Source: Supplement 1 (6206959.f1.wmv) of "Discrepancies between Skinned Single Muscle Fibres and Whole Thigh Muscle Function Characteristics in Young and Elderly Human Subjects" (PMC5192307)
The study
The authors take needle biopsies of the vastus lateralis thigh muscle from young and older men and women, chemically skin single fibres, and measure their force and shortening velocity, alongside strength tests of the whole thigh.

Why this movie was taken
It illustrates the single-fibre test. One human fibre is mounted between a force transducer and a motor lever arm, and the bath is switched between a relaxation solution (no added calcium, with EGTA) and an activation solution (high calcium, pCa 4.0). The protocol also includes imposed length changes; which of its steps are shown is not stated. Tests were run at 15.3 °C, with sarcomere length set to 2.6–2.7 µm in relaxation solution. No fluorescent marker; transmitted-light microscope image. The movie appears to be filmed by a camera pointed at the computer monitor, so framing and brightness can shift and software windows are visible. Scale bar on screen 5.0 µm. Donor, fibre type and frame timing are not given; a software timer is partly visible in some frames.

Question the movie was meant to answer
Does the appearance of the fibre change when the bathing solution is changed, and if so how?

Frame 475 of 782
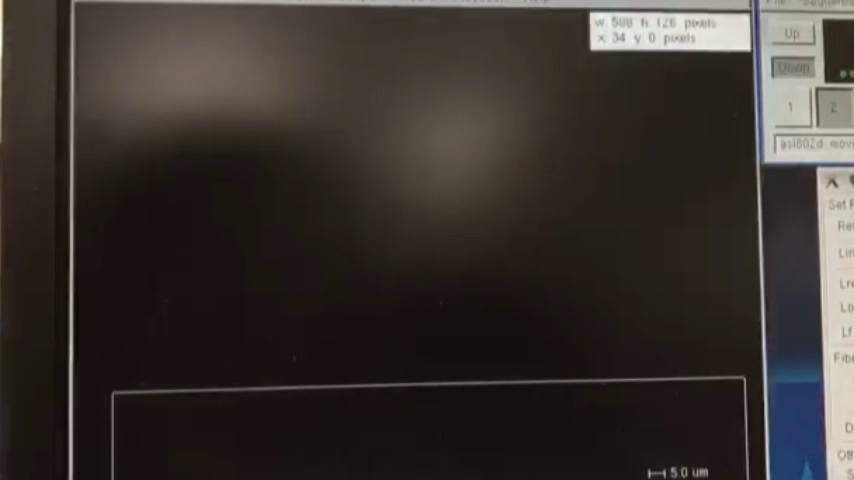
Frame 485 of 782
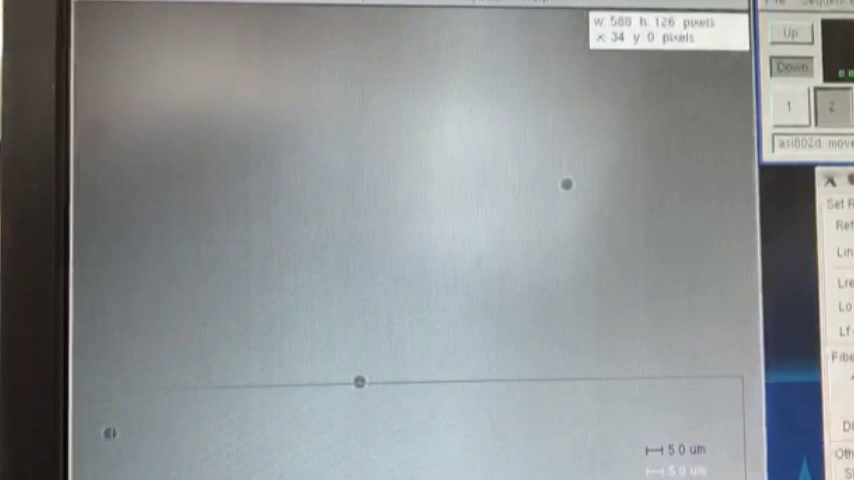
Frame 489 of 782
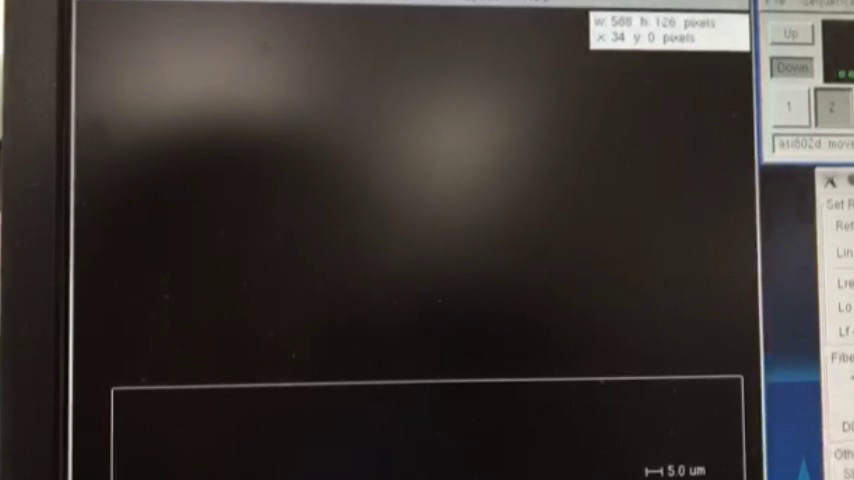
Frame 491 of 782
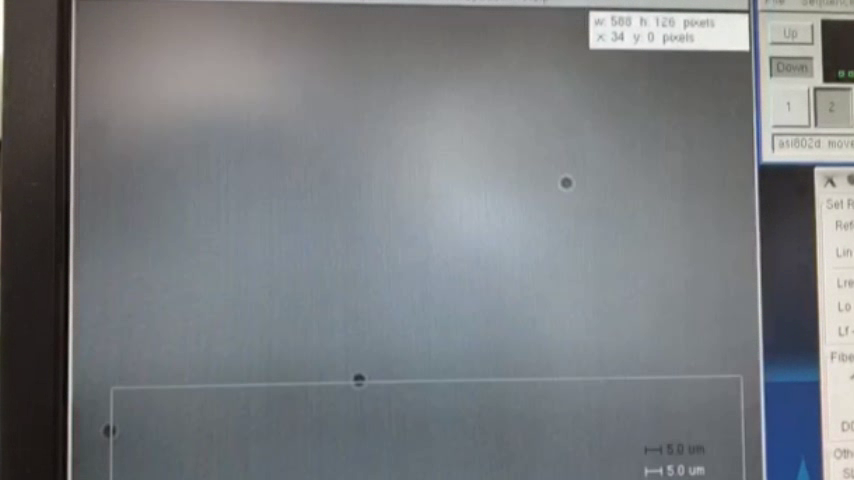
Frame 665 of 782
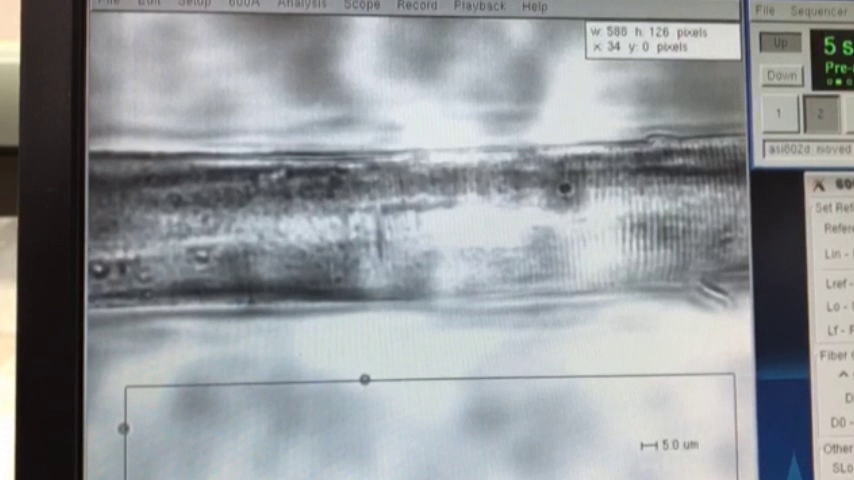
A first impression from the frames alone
Relaxation goes in sequence: the fold half lengthens first, then the other half lets go and the whole segment swings back. In the Pre-a… bath the distance from the dark bands to the fold opens early while the bands slide away from the fold. From about frame 625 the direction reverses: bands, bodies and fold all move toward the fold end, and the body-rich half lengthens. Established knowledge: cardiac myofibrils relax with a sudden give of a few weak sarcomeres [PMC7932984]. Inference: early-relaxing sarcomeres are stretched by neighbours still contracting, giving a similar sequence in a whole fibre over seconds. The half that lengthens first also contains the zone that did not shorten, so its weakness during activation and early release may share a cause. Mount or stage motion could explain the bulk slide, but not the opposite length changes.

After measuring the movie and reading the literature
A relaxing muscle fibre lets go in sequence
In the one relaxation filmed, when calcium was removed from a contracted human muscle fibre, the part next to a surface fold lengthened over about three seconds while the visible part beside it kept its length and slid away, and only then did that part lengthen and the whole visible piece swing back.

What cannot be tested comes first: there is one fibre, one relaxation and no force record, so cause and mechanism remain open. The order of events itself is clear.

After correction for camera drift and zoom, landmarks were followed from arrival in the relaxing bath, timed by the software clock at about 30 frames per second. For three seconds the body-rich block kept its length to within about 1% by landmarks while sliding left by 59 px. The fold moved only 24 px, so the bands-to-fold distance grew by 12%, nearly all of it between the edge of the unstriated block and the fold. A dense grid agreed: block medians between -1.7 and +1.2%, fold-side medians of 11-17%, positive in every row. Striations beside the fold widened by about 9%. Between 2.9 and 3.5 s the movement reversed. The block then lengthened by 9-13% and everything moved right, while the fold half had levelled off by frame 631. Synthetic stretches show that a change in either half would have been found. The first reader's order is right, but the divide is the edge of the striated zone, not the dark bands.

The idea of a weak zone is half supported. Late in activation the dot-to-fold distance hardly changed (-0.6%) while block spans shortened by 1.6-5.5%. Against it, the dense grid finds no shortening only closest to the fold; the border, where much of the later lengthening occurs, was itself shortening by about 4%.

The proposed pull by contracting neighbours is not seen: the visible neighbour did not measurably shorten. The pull must lie beyond the left edge, as active fibre or a moving mount. A slower left drift was already under way in activation.

The paper supplies one serious rival. Its protocol restores fibre length four seconds after return to relaxing solution. A motor step would be abrupt and the turn is smooth, but a slow ramp is not excluded. Earlier action of the solution at the fold end, or damage there, could also set the order. A late recoil of the fold half that I first read from tracking did not survive a check by eye.

The paper says only that the fibre contracted and relaxed and plots whole-fibre force. The closest paper opened describes relaxation beginning with the give of weak sarcomeres, in myofibrils, with a parallel in intact skeletal fibres. What is left as new is one example in a skinned human fibre, over larger zones and seconds. Force with both ends in view would decide the mechanism.

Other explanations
1. Imposed length change by the motor (about 15%). For: the protocol restores length 4 s after return to relaxing solution. Against: the turn is smooth over seconds with no step, and the film leaves activation at 12 s on the timer, against 73 s in the protocol. A slow ramp or a moving left attachment is not excluded and could add to the slide; alone it does not explain why one zone lengthens and the next does not.
2. Relaxing solution acting earlier at the fold end, or on more permeable damaged fibre (about 15%). Same order expected; nothing in the film excludes it; can coexist with the best explanation.
3. Stage, camera or zoom motion (about 2%). Registration and unequal displacements exclude it for the length changes; uniform stage motion could add to the slide.
4. Tracking, striation aliasing or focus artefact (about 3%). Focus changes at about frames 625-655. Against: non-periodic landmarks, a wide-patch grid, striation spacing and synthetic controls agree for phase 1 and for the block in phase 2.

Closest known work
Nearest opened: PMC7932984 (passages). It reviews relaxation as a slow phase with sarcomeres isometric, then a fast phase begun by the give of a few weak sarcomeres and dominated by dynamics between sarcomeres; it says the behaviour parallels intact skeletal fibres, citing Huxley and Simmons 1970 and 1973, Cleworth and Edman 1972, Edman and Flitney 1982. Same: a weak part lengthens first. Differs: there single myofibrils, fast solution change, force recorded; here a whole skinned human fibre, zones tens of micrometres long, seconds, no force. Left as new: only the setting and scale, in one fibre.
PMC10808998 (passages): rabbit psoas myofibrils, repeatable sarcomere length changes over activation cycles; steady states, not order of relaxation; its deactivation video was not viewed.
PMC9092595 (passages): review of sarcomere non-uniformity; lists Telley 2006 on half-sarcomere dynamics in relaxation. PMC1367057, tried as that paper, was not in the open collection. Edman and Flitney 1982 was not read.

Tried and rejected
Withdrawn: comparing 17-23% block shortening (frames 139-449) with no change beside the fold (frames 361-449). The windows differ, and those early tracks jump at refocusing (minimum match 0.31-0.35). Same-window values replace it.
Withdrawn: late recoil of band-fold to about 326 px. The fold is clipped by the screen edge; by eye the band-to-fold-tip distance is about 325 px at 671, 701, 741 and 781, so no recoil by that measure.
Withdrawn: the rise in striation period to 6.9 px after frame 641, from a fixed window into which other fibre moved; in a moving window it falls to 6.0 px.
First activation registration failed (about 20 px), replaced at 0.1-0.3 px. First grid saturated at frames 629 and 643; some of its spans disagreed (row 280, x 240-340, +11% in phase 1; row 200, x 600-660, -18%, a sign of striation aliasing), so it was rerun with wide patches and return checks. The upR track sticks to a screen handle after about frame 651. In the two moving windows reaching further left, phase 1 striation peaks were mostly too weak to read. Micrometres avoided: the on-screen bar makes relaxed striations about 2 µm, below the stated 2.6-2.7 µm.

